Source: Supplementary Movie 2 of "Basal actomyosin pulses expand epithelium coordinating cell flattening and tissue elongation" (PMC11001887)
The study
The authors film the follicular epithelium, the cell layer that surrounds the oocyte, in dissected, live Drosophila egg chambers late in oogenesis (about stages 10B to 12), and study the actomyosin at the basal side of these cells, which faces the extracellular matrix.

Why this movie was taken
It is part of the basic description of wild-type tissue. Posterior follicle cells express E-cadherin-GFP (green, cell boundaries) and Sqh tagged with a red fluorescent protein (red, Myosin-II regulatory light chain). Live confocal imaging of the basal domain; chambers were slightly compressed to reduce curvature. Three panels side by side show three different periods, each with the authors' label on screen; they may come from different egg chambers. The clock in each panel runs from 0 to 40 min, about 0.5 min per frame. Axes printed in the right panel: anterior left, posterior right, dorsal up, ventral down. Printed scale bars 10 µm (the caption says 5 µm).

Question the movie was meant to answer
How do cell outline, basal area, position and basal Myosin-II signal behave over time within each period, and do the periods differ?

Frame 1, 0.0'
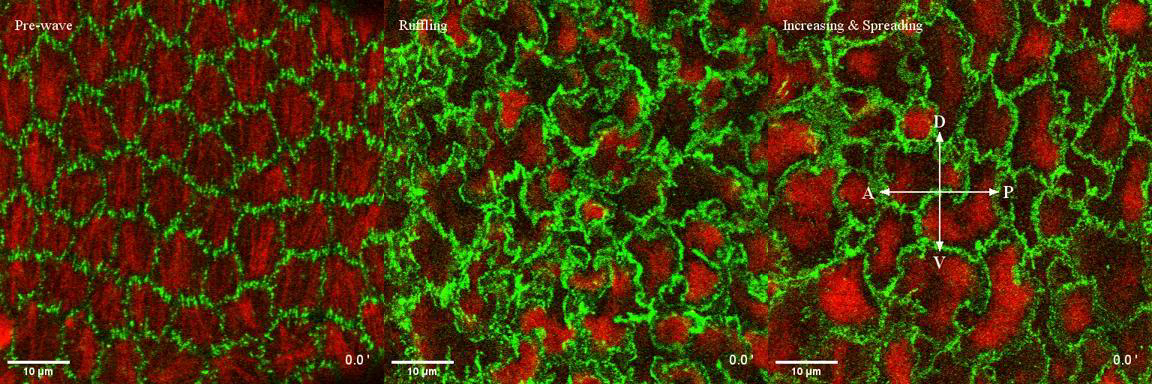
The follicular epithelium is a single cell layer that encloses the oocyte, seen here at its basal face. E-cadherin-GFP marks where neighbours adhere, and tagged Sqh reports the Myosin-II that can pull on the basal cortex. In earlier egg chambers, basal Myosin-II pulses over minutes on parallel actin bundles anchored through integrins to the matrix, helping to restrain the egg's girth and elongate it. The movie asks how this contractile system, and cell shape with it, behaves in three later periods.

In pre-wave, the cells tile as fairly regular polygons with beaded junctions, and Sqh lies in fine parallel fibres running roughly dorsal-ventral (if the printed axes apply here too), as expected of stress fibres. In ruffling, the boundaries are deeply folded, basal areas are uneven, and Sqh forms compact patches in some cells while others are dim. Folded outlines suggest junctions with slack, or neighbours pulling unequally. In increasing and spreading, the outlines are smoother and bowed, and some cells carry broad central Sqh domains without clear fibres beside nearly empty neighbours. The wide E-cadherin bands there are probably lateral membranes cut obliquely.

Myosin organisation therefore differs between periods, but one frame cannot show pulsing or spreading, and separate chambers would not prove a sequence.

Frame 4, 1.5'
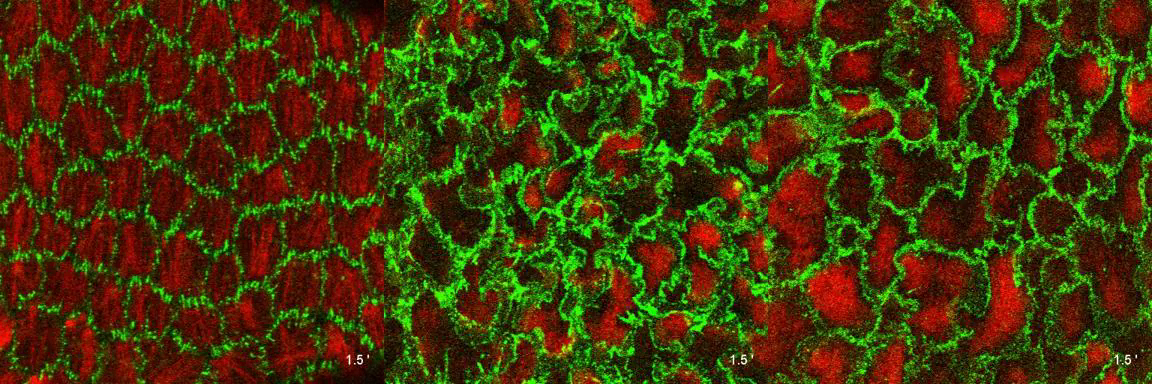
In the increasing and spreading period, basal Myosin-II is being loaded and unloaded cell by cell within a minute or two. Sqh fades steadily in the small rounded cell near the dorsal arrow tip, in the small cell just anterior of the axes and in the cell beside the ventral arrow. Meanwhile it strengthens along one side of the cell ventral to that last one, and the large ventral-anterior cell stays bright. Because neighbours change in opposite directions, bleaching or a uniform focus shift is unlikely. Local Rho-kinase activation and phosphatase-driven disassembly could produce this, though neither is visible here. Boundaries bend only modestly, so a clear link between Myosin and basal area is not yet established.

In ruffling, folds shift slightly and the brightest central patch dims while a nearby patch becomes a short band, so Myosin is also dynamic there. Pre-wave cells keep their outlines and fibres, consistent with a stably anchored, more evenly loaded basal network.

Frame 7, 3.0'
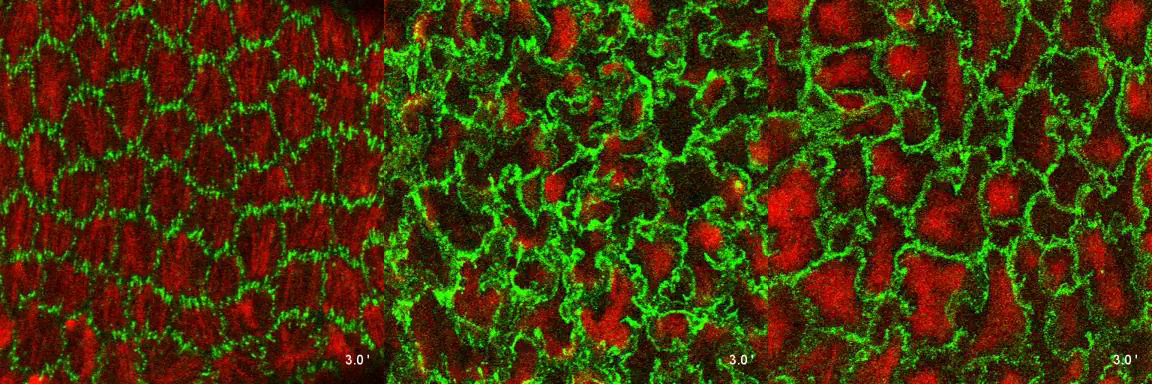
In the increasing and spreading period, neighbouring follicle cells now load basal Myosin-II while others unload. Sqh strengthens in a cluster near the middle of the field, mostly after 2.0'. A small rounded cell fills with a compact disc, the larger cell anterior to it gains a broad medial patch, and the next cell dorsal-anterior goes from a faint strip to a bright patch. Sqh also spreads from one corner across the cell just ventral, while the large ventral-anterior cell dims.

Shape now changes too: the dorsal-anterior cell gives up basal area as its curved border with the central cell retracts and straightens. This fits medial actomyosin pulling that border inward. But the central cell gains both Sqh and basal area, so more Myosin does not simply mean a smaller cell; relative pull and adhesion probably matter.

In ruffling, the central patch keeps fading as separate cells brighten and the folds rearrange. Pre-wave cells hold their shape and fibres.

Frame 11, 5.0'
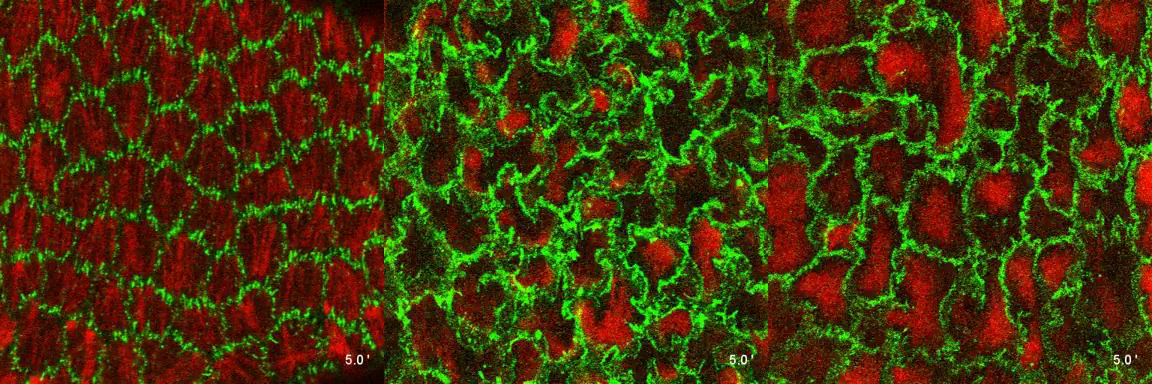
Basal Myosin-II in the increasing and spreading period now completes rises and falls within minutes, as expected of pulsing. The cell dorsal-anterior to the central one peaks near 3.5-4.0' and has largely faded by 5.0', while the central cell stays loaded. The compact mid-field disc behaves differently: it only dips near 4.5' and is regaining Sqh by 5.0', so a cell can turn its motors down partway and up again without emptying. Toward the posterior, one nearly empty cell gains Sqh by 4.0' and is more diffuse at 5.0'. The cell dorsal-posterior to it dims, then reloads as a brighter, compact band, so its contractile machinery is reused. A more ventral neighbour steadily empties.

Two adjoining ventral cells gain Sqh, yet their basal outlines widen and bow outward. This again argues against Myosin level alone setting basal area. Perhaps the network spreads with the expanding basal surface, or unloading neighbours yield; the frames cannot separate these.

In ruffling, Sqh strengthens in two neighbouring ventral-central cells (if the axes apply) and fades elsewhere amid shifting folds. Pre-wave fibres and outlines remain essentially unchanged.

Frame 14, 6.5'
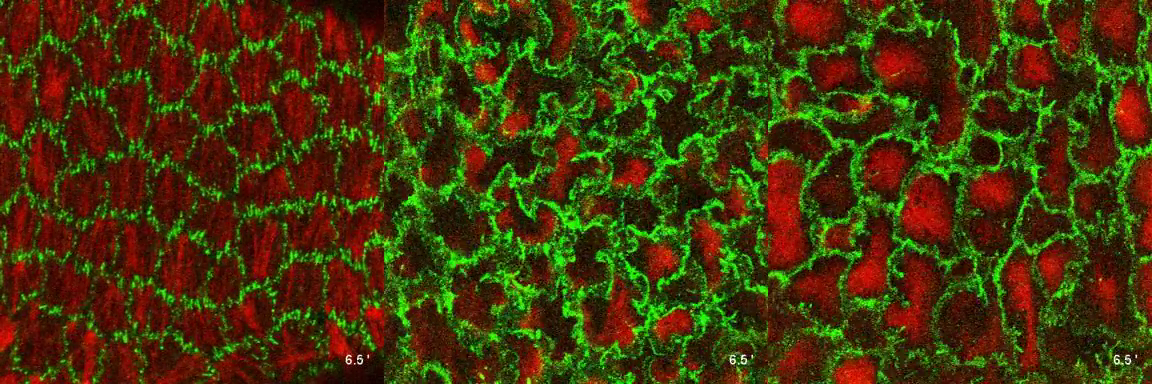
In the increasing and spreading period, basal Myosin-II now spreads within cells as well as switching between them. In the central cell, Sqh expands from a medial patch to fill most of the basal face by 6.5', without obvious area loss. The cell just dorsal-anterior to it loads from a faint patch to a compact disc and rounds out, while the small four-sided cell anterior to the central cell unloads, mostly after 5.5'. The elongated cell between them concentrates Sqh at its ventral end, suggesting local assembly or contractile flow rather than uniform recruitment. Toward the posterior, the band that had reloaded by 5.0' disperses within about a minute, as a more dorsal neighbour loads.

The nearly empty cell dorsal to the large anterior cell widens at its basal face, so area can grow with little basal Myosin-II, perhaps passively as neighbours pull or yield.

In ruffling, a mid-field cell steadily loads Sqh while one of the two recently strengthened ventral-central cells fades. Pre-wave remains stable.

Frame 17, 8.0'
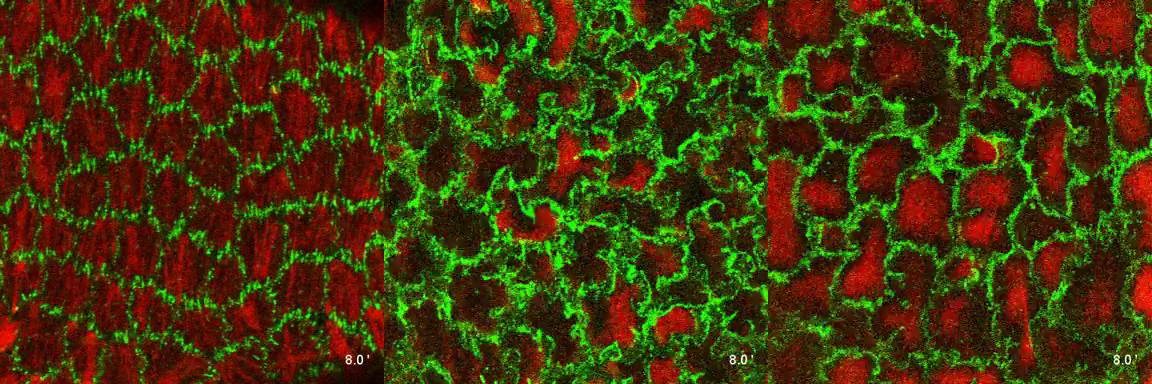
In the increasing and spreading period, follicle cells can start loading basal Myosin-II at one edge. The small, nearly empty rounded cell posterior-dorsal to the central cell gains Sqh against its curved posterior border by 7.5', and the signal is intense by 8.0'. In earlier-stage follicle cells, Rho-kinase appears first at the basal junction and flows inward about a minute ahead of Myosin (PMC5865161), so an edge start fits that route, though a tilted lateral cortex could contribute. Its basal outline barely changes, so shape does not immediately follow Myosin.

Just ventral, a faint Sqh patch strengthens between 6.5' and 8.0' beneath one already loaded. The E-cadherin boundary between them is incomplete, so these may be neighbours or two pools in one cell. The elongated cell to their posterior and cells at the posterior edge also load. The large dorsal cell loses about half its strong anterior disc, a ventral-posterior cell and several ventral cells unload, and the dorsal-anterior disc ebbs slightly: cycling remains asynchronous. The whole field has by now moved about 3 µm anteriorly.

In ruffling, Sqh builds into a crescent around a deep junctional fold, perhaps marking uneven pull there, while other patches fade. Pre-wave fibres and outlines persist.

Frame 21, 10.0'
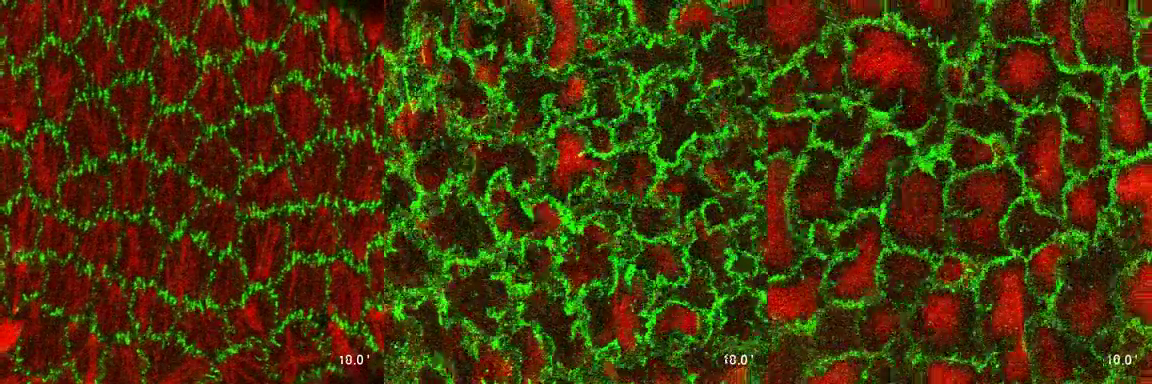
In the increasing and spreading period, the large dorsal cell now reloads basal Myosin-II while the mid-field group unloads. What was left of its earlier disc brightens at each step into a broad, intense medial domain, roughly doubling between 8.0' and 10.0' with no clear area loss, suggesting that strong assembly can precede contraction or be balanced by neighbours. Meanwhile Sqh in the central cell thins but still covers most of the basal face, as if the network loses motors or tension while staying spread rather than collapsing.

The edge-loaded rounded cell peaks near 9.0' and is emptying by 10.0', so that was a transient pulse. The two pools ventral to it fade into one diffuse signal around the incomplete boundary, favouring a single infolded cell. A small cell further ventral brightens and dims within about two minutes, while posterior and ventral-anterior cells load, so cycle lengths appear to differ.

In ruffling, the Sqh crescent splits: its anterior arm fades most, while its posterior arm weakens but remains as a patch beside the persisting fold. Pull around that fold can therefore become one-sided without the fold opening. Pre-wave is unchanged.

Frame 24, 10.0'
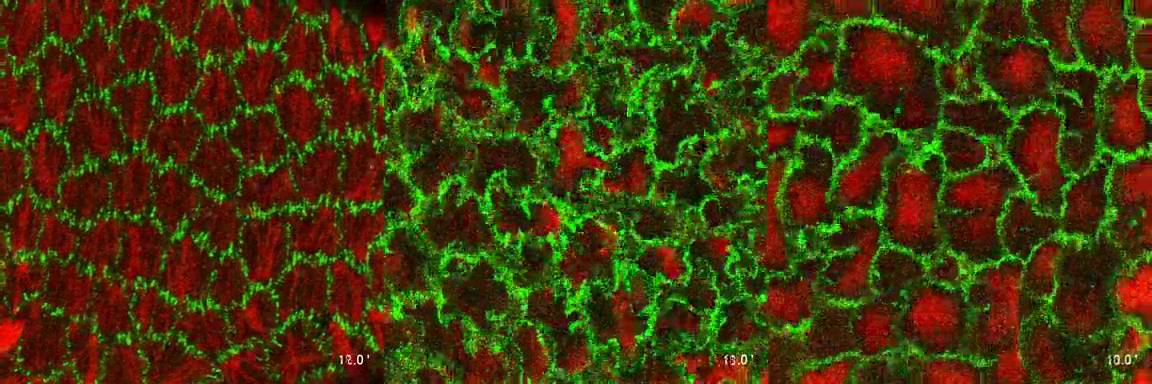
In the increasing and spreading period, the central follicle cell reloads its basal Myosin-II: the Sqh that had thinned but stayed spread now builds into a brighter, compact medial domain, with little change in basal area. The broad network was therefore not simply disassembling, and probably served as a scaffold onto which motors were recruited again. A rounded ventral cell also strengthens into a broad domain, as do cells just anterior to the central one.

The elongated ventral-posterior cell unloads steadily, leaving weak Sqh mainly along its posterior side. A smaller posterior cell's compact patch fades as it becomes more diffuse, consistent with motor loss or relaxation. The large dorsal cell also dims, ending its rise without clear constriction.

Beside the incomplete boundary, the dorsal pool condenses while the ventral one fades, so my single-cell reading is less secure.

In ruffling, some ventral patches fade as others brighten amid persistent folds. Pre-wave stays stable.

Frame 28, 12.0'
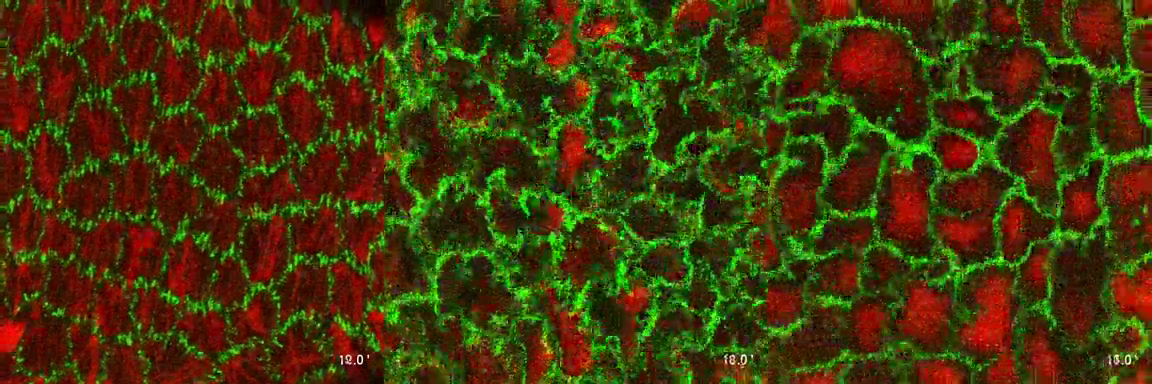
In the increasing and spreading period, a follicle cell now pulses a second time: the small rounded cell, nearly empty by about 11', refills to an intense disc by 13.5', about five minutes after its first peak near 9'. Its basal machinery can therefore be reactivated on nearly the time scale of the basal Myosin oscillator in earlier-stage follicle cells, about seven minutes (PMC5865161). Its basal area changes little, so the pulse again lacks an obvious constriction.

Beside the incomplete boundary, the dorsal Sqh pool fades before the ventral one builds into a strong patch. This opposite timing favours two separately regulated cells, although Myosin redistribution within one infolded cell remains possible. The oval cell to their posterior also concentrates Sqh into an elongated band. The ventral-posterior cell reverses its unloading: Sqh gathers at its ventral end, then extends dorsally, consistent with local assembly that spreads or with cortical flow. The rounded ventral cell and several anterior cells dim.

In ruffling, dorsal and ventral-central patches strengthen while the mid-field patch persists. Pre-wave outlines and fibres hold, with at most slight brightening in a few ventral cells.

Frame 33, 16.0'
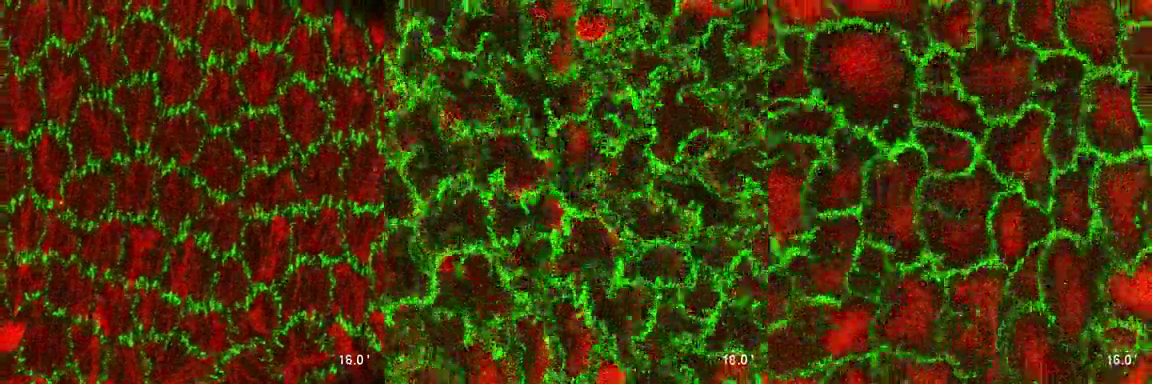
In the increasing and spreading period, the mid-field cells unload basal Myosin-II together while their neighbours load. The central cell's medial Sqh domain weakens steadily to a faint remnant at its ventral end. The small rounded cell to its posterior-dorsal side ends its second pulse, and the strong ventral pool beside the incomplete boundary also fades. These cells do not shrink as they load or recoil as they unload; instead the sheet stretches slowly beneath the pulses. Cells on the anterior side move anteriorly faster than those behind them, so by 16.0' the tissue is about 10% longer along the anterior-posterior axis than at the start, with almost no dorsal-ventral change. The cell around the incomplete boundary has widened from about 9 µm at 8.0' to 11.6 µm. Rolling of the curved surface could exaggerate this.

Further ventral, the rounded cell brightens, then fades late. The ventral-posterior cell loses Sqh from its ventral part first, keeping a dorsal patch before that too becomes diffuse, so disassembly is also local. The smaller cell anterior to them builds an intense patch, and the oval posterior cell dims and reloads.

In ruffling, the long-lasting mid-field patch finally fades as most patches weaken, although one dorsal cell gains a rounded Sqh disc; the junctions stay folded. Pre-wave remains stable.

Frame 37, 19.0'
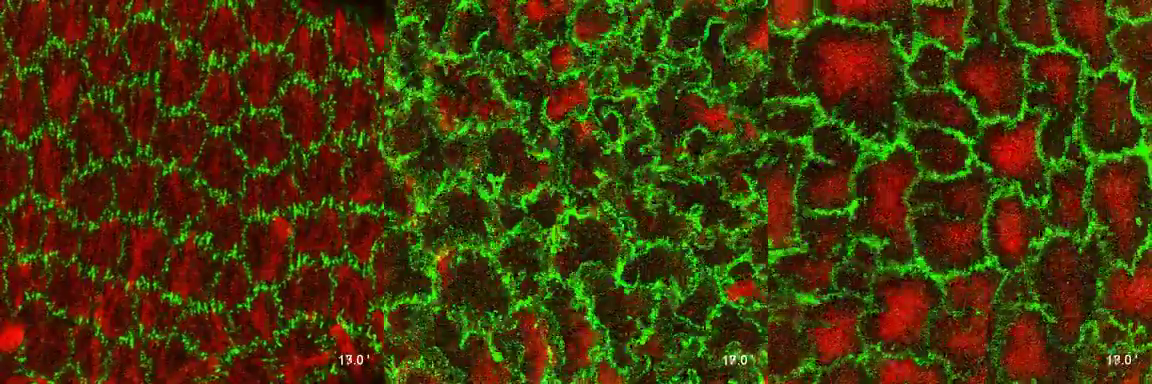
In the increasing and spreading period, the central follicle cell starts another basal Myosin-II pulse from what the last one left behind. The weak Sqh at its ventral end is joined by signal more dorsally, until a dorsal-ventral band fills the mid-face by 18.0'. Residual network probably seeds this reassembly, though cortical flow could also spread it. The cell keeps its width, and its posterior border only bows slightly.

Beside the incomplete boundary, the ventral Sqh pool builds while the dorsal one stays weak, so the two still behave as separately regulated. The rounded ventral cell reloads from diffuse to intense, mostly late, just as its posterior neighbour's dorsal patch fades. Two dorsal-posterior cells strengthen, while an elongated ventral-posterior cell empties. Loading therefore remains asynchronous and reversible.

In ruffling, the dorsal disc gives way as new patches strengthen amid persistent folds; compression makes the finer fold changes uncertain. Pre-wave cells keep their outlines and fibres.

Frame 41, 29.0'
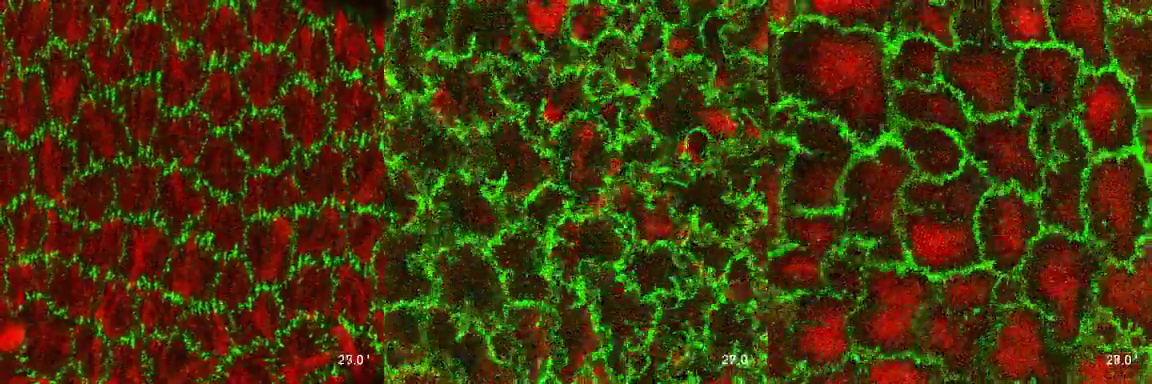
In the increasing and spreading period, the ventral compartment beside the incomplete boundary spreads its basal Myosin-II while still gaining it. Between 18' and 20' Sqh begins as a posterior-sided patch, extends anteriorly and becomes an intense broad domain, as the dorsal pool fades. Assembly probably propagates across the basal cortex, though flow could contribute; the opposite timing again favours separate regulation. The compartment does not constrict: it widens slightly, from about 12.3 to 12.8 µm along the anterior-posterior axis, as the tissue around it stretches by some 3% in these two minutes.

The surrounding cells unload: the central cell's dorsal-ventral band, just completed, thins steadily, and the oval posterior cell and the cell dorsal to it fade too. The rounded ventral cell holds its Sqh, then becomes diffuse late. The elongated ventral-posterior cell that had emptied reloads, mostly late, and a dorsal-posterior cell builds a compact domain.

In ruffling, a ventral-central patch builds and a dorsal one strengthens while other ventral patches fade amid persistent folds. Pre-wave outlines and fibres persist.

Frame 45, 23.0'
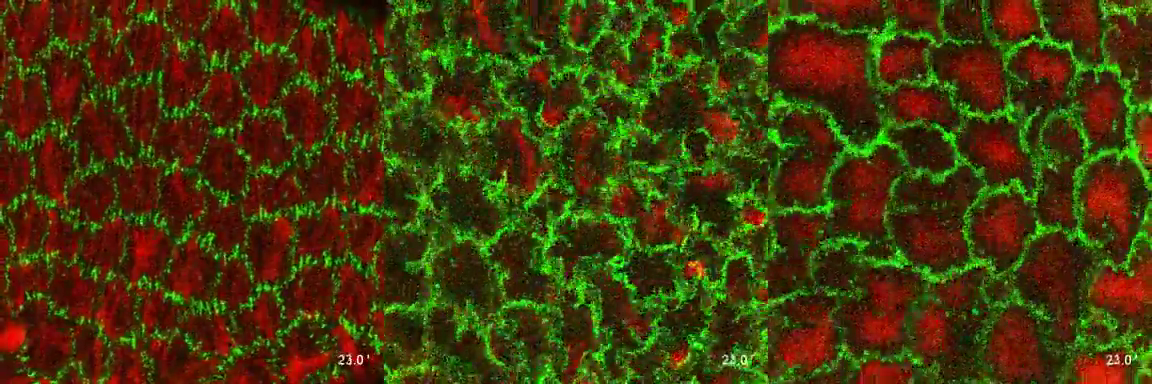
In the increasing and spreading period, basal Myosin-II loading shifts dorsally by 22' as the ventral group relaxes. The small cell just dorsal to the rounded, twice-pulsing cell builds a compact medial Sqh disc, and the next cell dorsal to it loads later, from its anterior side. The large dorsal cell's domain broadens anteriorly, and the central cell regains a diffuse dorsal-ventral band. The rounded cell between them stays nearly empty, so activation does not simply pass from neighbour to neighbour; each cell probably sets its own Rho-kinase and phosphatase balance.

The ventral compartment beside the incomplete boundary loses its intense domain steadily while keeping its outline, and the elongated ventral-posterior cell empties again as a posterior-edge cell loads strongly.

In ruffling, the dorsal-anterior patch fades while a mid-field band and a posterior patch appear; folds persist. Pre-wave outlines are unchanged, though one ventral cell's Sqh, raised since about 13', begins to climb further.

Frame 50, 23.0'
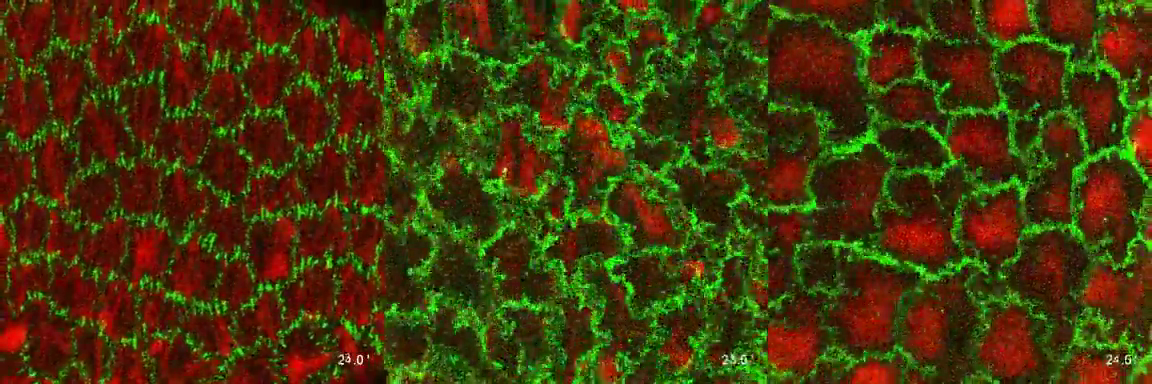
In the increasing and spreading period, the ventral compartment beside the incomplete boundary pulses again within about two minutes of unloading. Sqh stays weak at first, then concentrates ventrally into an intense patch, while the dorsal compartment remains nearly empty and the boundary between them becomes clearer. This strengthens the reading of two separately controlled cells, although local Rho-kinase activity within one infolded cell is not excluded.

The dorsal group relaxes instead: the large dorsal cell fades steadily, the central cell completes a small pulse near 23' before fading, and the compact disc between them and the dorsal edge fades late, all without obvious basal collapse. The cell anterior to the central one dims, then reloads. The empty rounded cell becomes more angular with almost no Myosin of its own, so its neighbours probably reshape it as the tissue stretches, now about 20% along the anterior-posterior axis.

In ruffling, two mid-field cells and a third just posterior-ventral (if the axes apply) load strongly and late, while a posterior patch disappears; folds rearrange but persist. Pre-wave outlines stay stable, but one ventral cell gathers Sqh into a patch about 1.7 times its early level, with another beside it also patchy, so isolated cells there load on a slower scale.

